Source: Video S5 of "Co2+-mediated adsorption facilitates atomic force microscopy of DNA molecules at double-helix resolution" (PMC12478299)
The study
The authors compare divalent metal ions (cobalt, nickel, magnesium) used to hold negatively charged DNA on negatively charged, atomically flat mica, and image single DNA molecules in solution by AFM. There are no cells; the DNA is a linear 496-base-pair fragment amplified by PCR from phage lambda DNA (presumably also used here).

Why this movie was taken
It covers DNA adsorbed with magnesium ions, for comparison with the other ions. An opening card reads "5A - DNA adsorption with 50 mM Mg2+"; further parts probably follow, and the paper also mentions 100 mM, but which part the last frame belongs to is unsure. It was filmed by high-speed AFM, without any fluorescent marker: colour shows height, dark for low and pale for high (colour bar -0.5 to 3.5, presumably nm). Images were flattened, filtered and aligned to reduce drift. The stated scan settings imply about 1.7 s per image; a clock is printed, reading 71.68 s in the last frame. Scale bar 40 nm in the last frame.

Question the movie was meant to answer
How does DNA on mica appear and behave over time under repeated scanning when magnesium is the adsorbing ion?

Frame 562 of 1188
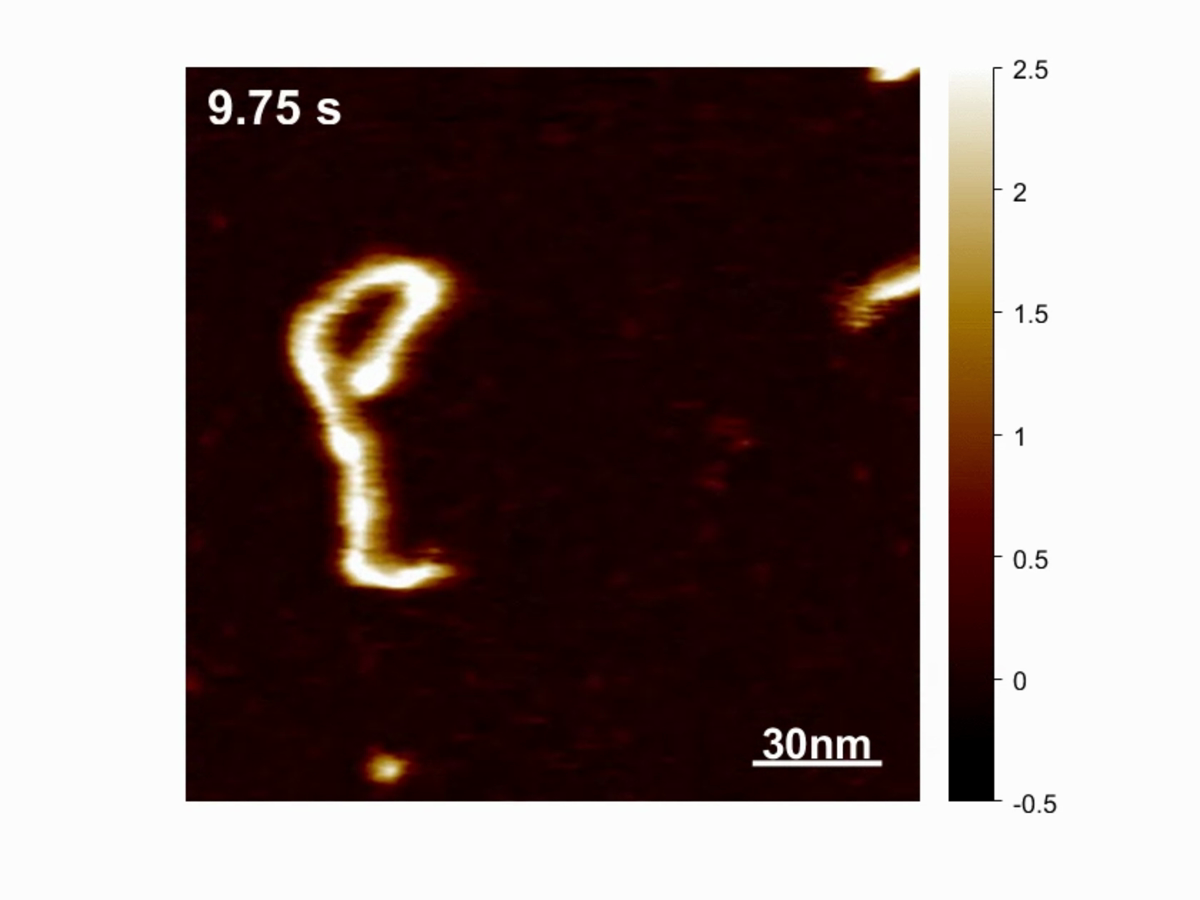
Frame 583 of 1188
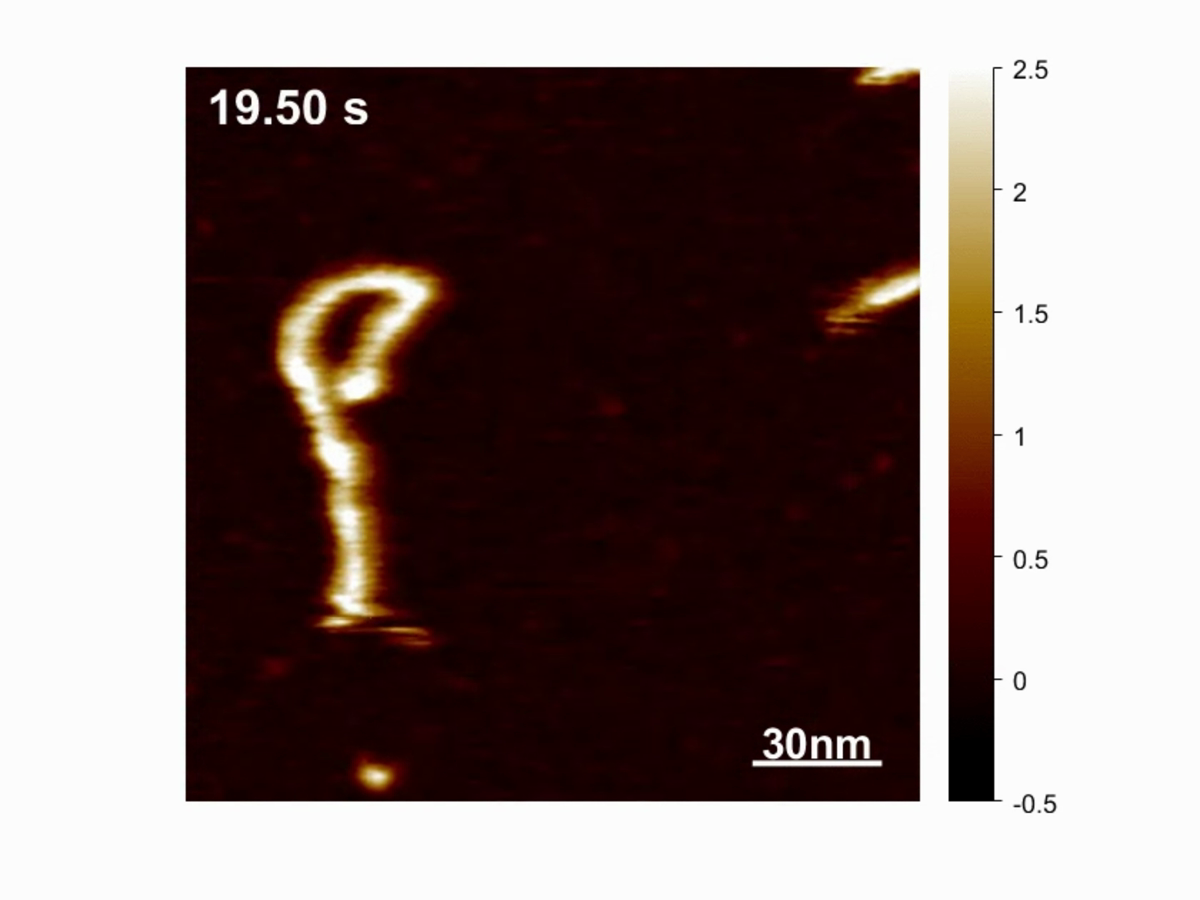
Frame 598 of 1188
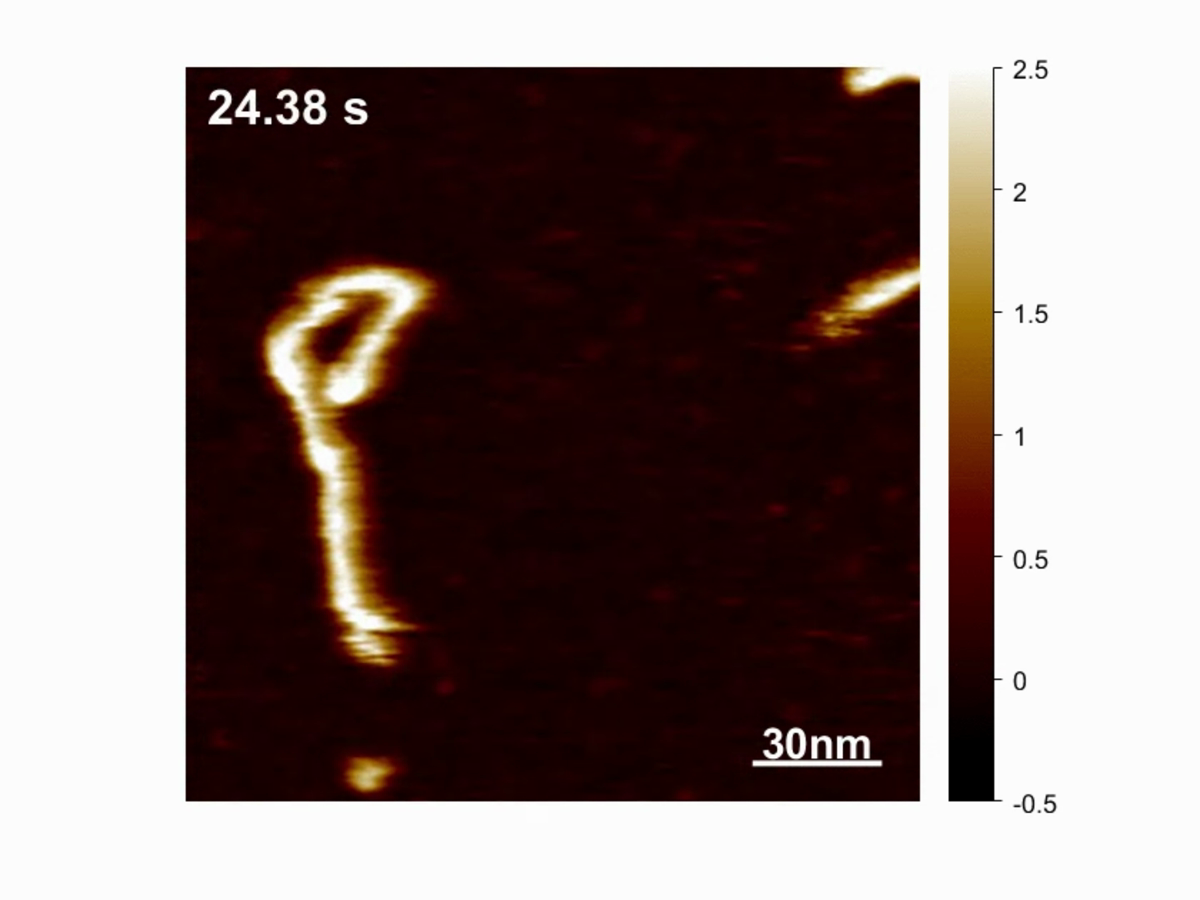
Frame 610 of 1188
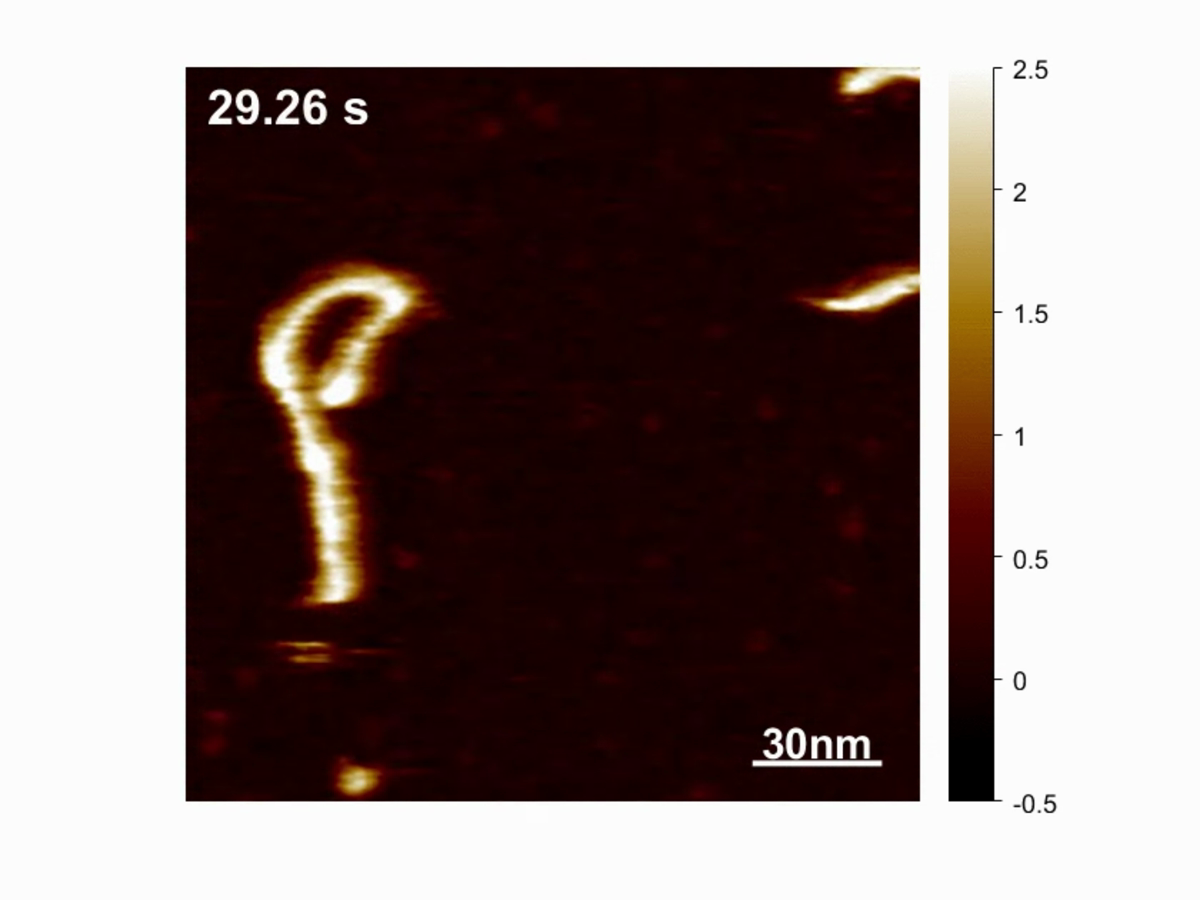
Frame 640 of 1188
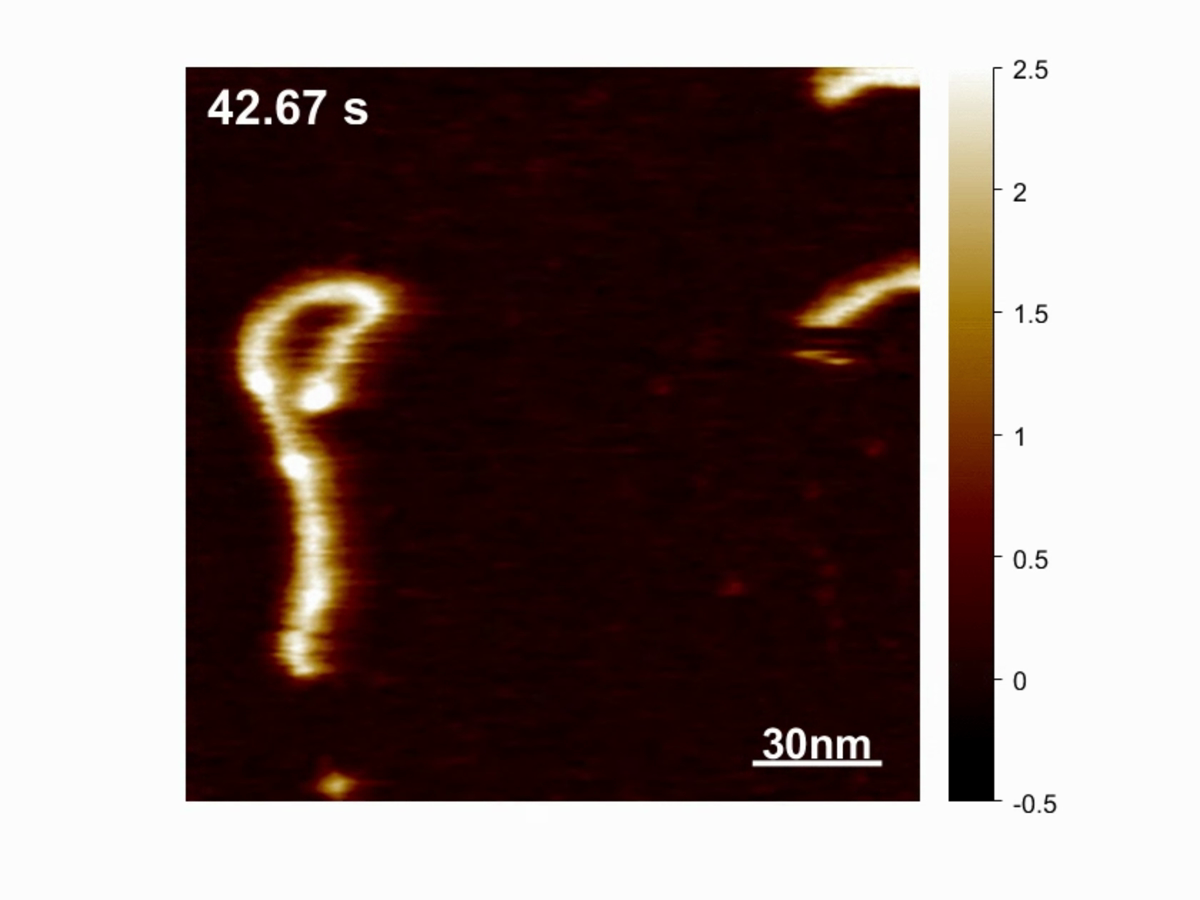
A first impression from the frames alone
The curl may turn at one localised hinge rather than bend smoothly. Seen: at 2.44 s in 5C the curl is a fairly smooth ellipse. From 9.75 s it is D-shaped, with a nearly straight inner arm meeting the outer arc at a tight corner that stays at the apex to 43.89 s. From the earlier notes: the freed arm in 5D is about 40 nm long and switches between a few directions, which is close to the distance from that corner to the curled end. Known: a smooth turn of about 8-10 nm radius costs roughly 10 kT, whereas a kink or flexible joint costs less. Inference: the duplex may contain a kink, nick or melted stretch at the apex. This would explain both the long life of the tight curl and the arm swinging as a fairly rigid rod after release. Ion contacts holding a smooth bend remain the simpler alternative.

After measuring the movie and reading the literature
DNA curl turns at one tight corner
In one curled DNA molecule on mica, the curl turns at one tight corner about 25-31 nm from its end, and after the end lets go the free piece swings about nearly the same place; that place is also where the DNA stops being stuck to the surface, so damage to the helix is possible but untested.

What could not be tested comes first: nothing here distinguishes a damaged or kinked helix from a surface pin, because the DNA never slides, the helix is not resolved and there is no ligase-treated sample. This is one molecule.

In part 5C a 496-bp duplex on mica in 100 mM magnesium lies curled like a 'P'. The first reader suggested that the curl turns at one localised hinge. In 53 of 54 decoded frames the traced centre line has one main curvature peak, 24 nm from the curled end and 60 nm from a bright bead on the stem, turning 109±8° within 10 nm; other tracings give 116-126°, or 67-87° per 5 nm. Part 5D shows what I take to be the same molecule. While closed, its corner is 62 nm from the bead; once the end lets go, a 31-nm arm pivots 64 nm from it. Against exact identity, the position shifts 7 nm relative to a second bead and the arm is 6 nm longer than in 5C, so the match holds to about 7 nm. The pivot turns both ways and is nearly straight in 2 of 16 open frames. The corner is present from the first image and tightens gradually; the arm is not 40 nm.

The ordinary reading is attachment. Within 5C the corner is still on the mica to about 1 nm. After opening it is the border between immobile and mobile DNA, and 3 of the 4 ends in view pivot at such borders. The neighbour holds a fixed 66-76° corner. In the other four movies 36 of 37 open tracks have persistent corners, at no common position, although defect-free simulated chains also have corners of this moderate size.

The corner is nevertheless rare. By the same per-image measure 1 of 37 tracks is sharper (119°), and 1.4-6% of simulated loops reach 109°; the 89° seen in closed 5D is reached by 22-39% of them. Its bend straddles published limits for intact B-DNA, but tracing choice alone moves it across, and a mica AFM study warns of exactly that.

Seen: a tight corner that stays put while closed and, to about 7 nm, becomes a two-way pivot. Inferred: a surface-held bend (about 65%); a kink, nick or melted spot about 28%. The nearest opened paper is PMC7887228 on kinked minicircles. The source paper (text, and Fig. 5) does not measure local bending.

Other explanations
1. Structural weak point (kink, nick or small melted stretch) at the apex: about 28%. For: 67-87° per 5 nm and radius 2.4-3.8 nm straddle published limits of intact B-DNA (75° per 5 nm, PMC7887228; 3.5-4.0 nm, PMC3737528); two-way pivot; rarity of the angle. Against: not separable from a surface pin; no height dip or break measured; early turn 62-72° per 5 nm is below the limit; 5D closed turn only 89° per 10 nm; tracing choice moves the value by 20°; 7 nm shift across release. Needed and not possible here: ligase treatment, helix resolution, a molecule that slides.
2. Sequence-set bend or flexible site: about 4%. The folded turn profile of 37 tracks of one sequence is flat away from the ends (19-29° per 10 nm). Folding mixes the two ends, so a weak site could be diluted.
3. Tip pushing or tracing/blur as the whole explanation: about 3%. The corner survives 53 of 54 frames and four tracings. Tip force may help release and swing the arm; the authors stress force dependence. Not tested.

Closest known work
Nearest: PMC7887228 (opened), AFM in liquid and simulation of supercoiled DNA minicircles; B-DNA sustains about 75° per 5 nm, defective sites average 106±15° and act as flexible hinges. Same: a bend near that limit. Differs: torsional stress and helix resolution there; linear DNA and no resolved defect here. Left as new: only that one surface-held curl of linear DNA tightened over 44 s and that, in a second sequence, its released arm pivoted close to the same place.
PMC3737528 (opened): review, kinks below a radius of about 3.5-4.0 nm.
PMC4267637 (opened): solution AFM on mica with Mg2+; worm-like down to 7 nm, kinks negligible, earlier apparent kinkability partly a tracing artefact.
PMC8141082 (opened): surface forces make many kinks in trapped DNA on charged lamellar films; different substrate, imaged in air.
PMC8233940 (search abstract only): theory of stiff arms joined by a hinge such as a nick or bubble.

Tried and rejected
Two claims of the first draft were withdrawn on checking: that the corner exceeds every tracked molecule (1 of 37 tracks reaches 119° per image; the 105° maximum was of time-median profiles), and that the arm is up-right in about half of the images (13 of 32). The first population script gave no output and was replaced. Elastica peak curvature (0.13-0.17 /nm) is below the measured 0.26 but was not relied on, as surface contacts change the boundary conditions. Sampling does not explain 109° in 5C versus 89° in closed 5D. Closed 5D paths start at a loop waypoint rather than the true end, so only their bead distance is used. Traced lengths (about 135-150 nm for most) are short of roughly 165 nm expected. Not run: loop search in other movies, arm length versus pivot angle, height along the contour at the corner.

